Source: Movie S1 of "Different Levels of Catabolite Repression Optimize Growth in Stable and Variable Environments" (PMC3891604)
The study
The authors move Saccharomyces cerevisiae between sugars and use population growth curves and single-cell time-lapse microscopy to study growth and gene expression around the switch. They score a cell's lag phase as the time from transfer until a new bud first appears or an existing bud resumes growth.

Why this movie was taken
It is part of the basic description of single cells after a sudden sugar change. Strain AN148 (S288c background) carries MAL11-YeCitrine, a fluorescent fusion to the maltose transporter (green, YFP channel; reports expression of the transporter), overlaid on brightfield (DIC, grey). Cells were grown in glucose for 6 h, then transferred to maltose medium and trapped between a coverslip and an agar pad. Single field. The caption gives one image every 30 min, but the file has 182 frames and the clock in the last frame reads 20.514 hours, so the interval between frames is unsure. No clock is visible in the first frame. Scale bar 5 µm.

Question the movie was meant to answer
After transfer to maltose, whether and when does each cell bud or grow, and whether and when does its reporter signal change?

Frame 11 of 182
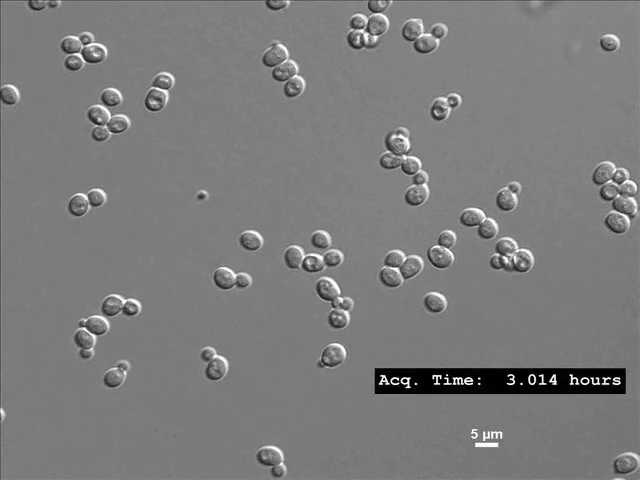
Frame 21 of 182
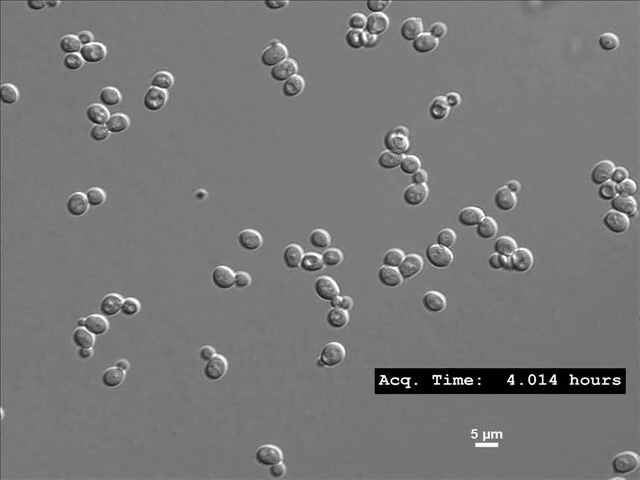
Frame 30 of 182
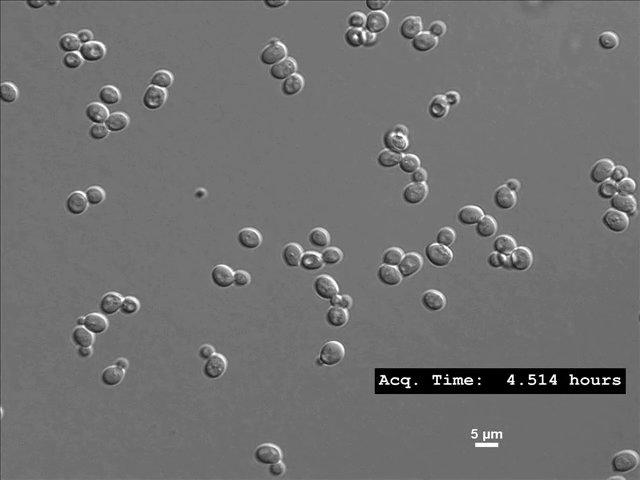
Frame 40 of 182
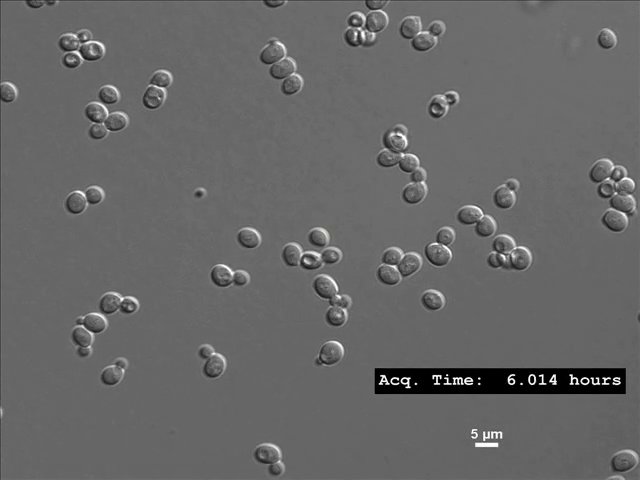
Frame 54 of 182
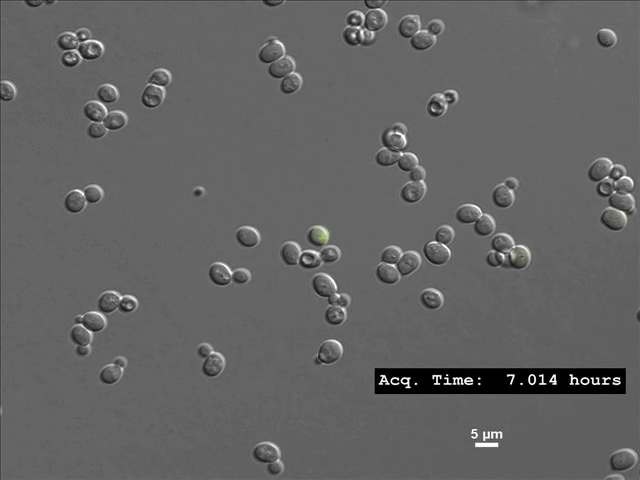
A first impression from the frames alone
Genetically similar cells in one medium escape over more than 12 h, and some never do. Seen: after a common halt to about 7.5 h, budding or bud regrowth begins at about 8 h in the first cell and about 18 to 19 h in late ones. Several pairs and groups stay unchanged and dark to 20.5 h. Touching neighbours often differ, and isolated cells escape without growing neighbours. Inference: a switch triggered inside each cell, amplified by inheritance, makes the apparent population recovery mainly growth of a few early lineages. This means bulk lag would not describe a typical cell.

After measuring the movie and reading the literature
Yeast cells wake unevenly after sugar switch
In one field of yeast moved from glucose to maltose, 35 of 64 scored starting cells switched on the maltose transporter, at times spread from about 6.5 to 20 hours on the movie clock, while the rest were not seen to do so by 20.5 hours; the paper itself already plots this kind of spread.

First, what could not be shown. Whether silent cells are dead or arrested needs a viability dye or a return to glucose, which this file lacks. The inheritance test that was possible came out negative: same-group cells were no more alike than shuffled ones (66 pairs, p=0.33), with unknown kinship and low power. No bulk curve accompanies the movie.

What is seen: when these yeast have only maltose, growth stops. Total cell area is flat from 2.0 to 7.5 h. Then cells leave the pause one by one. The first reporter signal appears at 6.5 h and the first new bud at 8.0 h; late cells start at about 17 to 20 h. Of 64 scored founder bodies, 35 turned on the transporter by 20.5 h (median 15 h, SD 3.8 h). The other 29 were scored as not on, but 13 of these crossed the automated threshold and were reset by eye; 16 were dark by both methods. The film holds 38 distinct half-hour images.

Touching cells often disagree: 35 of 66 same-group pairs are discordant. A left-right trend (rho -0.43, p=0.02, uncorrected) leaves room for a small local effect. One founder grew a nearly full-sized bud while dark, and some late cells light up without budding.

A variable delay inside each cell fits best, but the trigger is untested here. Early-lineage dominance is suggestive: a region with about 17% of starting area gave about half of the net gain, but it includes late escapers and is cut by the image edge.

Other movies, judged by eye, fit strain differences: UWOPS83-787.3 escapes quickly, the ancestor after long glucose is almost wholly arrested, and evolved isolates lie between.

The source paper reports the phenomenon: Fig 1G plots cumulative escape, Fig S1C-F the spread and growing fraction, Fig S2C this very field, and its model adds up cells with drawn lag times. S288c in Fig 1G escapes less often (under about 20% at 20 h) than this field's 35 of 64 reporter-on. Cerulus 2018 describes early, late and never escapers; Jariani 2020 shows kin similarity directly.

A ring-like look at 6 h seemed common among non-escapers (about 11 of 22 versus 0 of 22, unblinded), but an automated contrast score did not separate them (AUC 0.56). The finding is correct but ordinary: it is what the movie was made to illustrate.

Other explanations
1. Non-escapers dead or damaged from handling: about 20% for most of them; untested. For: refractile ring-like look in several by 6 h; the paper says not all cells seemed to survive. Against: some ring-like cells light late (G1d, G9a); few non-escapers in S2 and S4; arrest described as reversible elsewhere (PMC12642563).
2. Local medium or neighbour effects: about 15% as main cause of the timing spread; a minor part is not excluded. For: earlier onset on the right (28 groups, rho -0.43, p 0.02, uncorrected). Against: Mantel rho 0.07, p 0.12; 35 of 66 discordant pairs; one lone cell far from earlier responders.
3. State fixed before or soon after the shift (arrester/recoverer), a form of the main explanation: about 50% for the non-escapers. For: published kin similarity and early split (PMC7259953); hand-called rings in about 11 of 22 non-escapers versus 0 of 22 escapers, hand-picked and unblinded, and counting late-lighting G9a as a non-escaper. Against: automated contrast did not separate groups (63 bodies, AUC 0.56 at 6 h, p 0.41); no same-group similarity here (p 0.33).
4. Repeated frames, display scaling or glow: under 5% for the spread as a whole, since they cannot make new buds; but glow does affect the never-on count (13 of 29 reset by eye).

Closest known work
Nearest: PMC3891604 (source, opened), same field and phenomenon, with distributions.
PMC6211830 (Cerulus 2018, opened in passages): same shift; some cells escape within 6 h, others over 20 h, some never; population and single-cell lag side by side.
PMC7259953 (Jariani 2020, opened in passages): single-cell lag histogram with non-resumers; related cells have more similar lags (133 cells, p<8.68e-13). This tests the inheritance idea that this movie did not support.
PMC6510831 (review 2019, opened in passages): cell-to-cell lag differences and never-escaping cells.
PMC12642563 (preprint 2025, opened in passages): arresters and recoverers, using this paper's data.
PMC13622002: abstract only. PMC7726042 (Bagamery 2020): tried, not in the open collection.
Left as new: nothing in the main finding; only small details (one dark-budding cell, an unconfirmed ring-like look).

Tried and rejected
Same-group similarity: none (66 pairs, p 0.33). Spatial clustering: Mantel rho 0.07, p 0.12 (mean onset), rho 0.07, p 0.12 (earliest); left-right trend rho -0.43, p 0.02 and -0.41, p 0.03, uncorrected; no vertical trend. DIC contrast at 2 to 6 h as predictor: AUC 0.56 to 0.59, p 0.20 to 0.45. Hand-called rings: Fisher p 0.0002 but hand-picked and unblinded, not relied on. Automatic areas too poor in touching groups for size comparisons. Automated onset alone: 54 of 78 on, contaminated by moving bright neighbours.

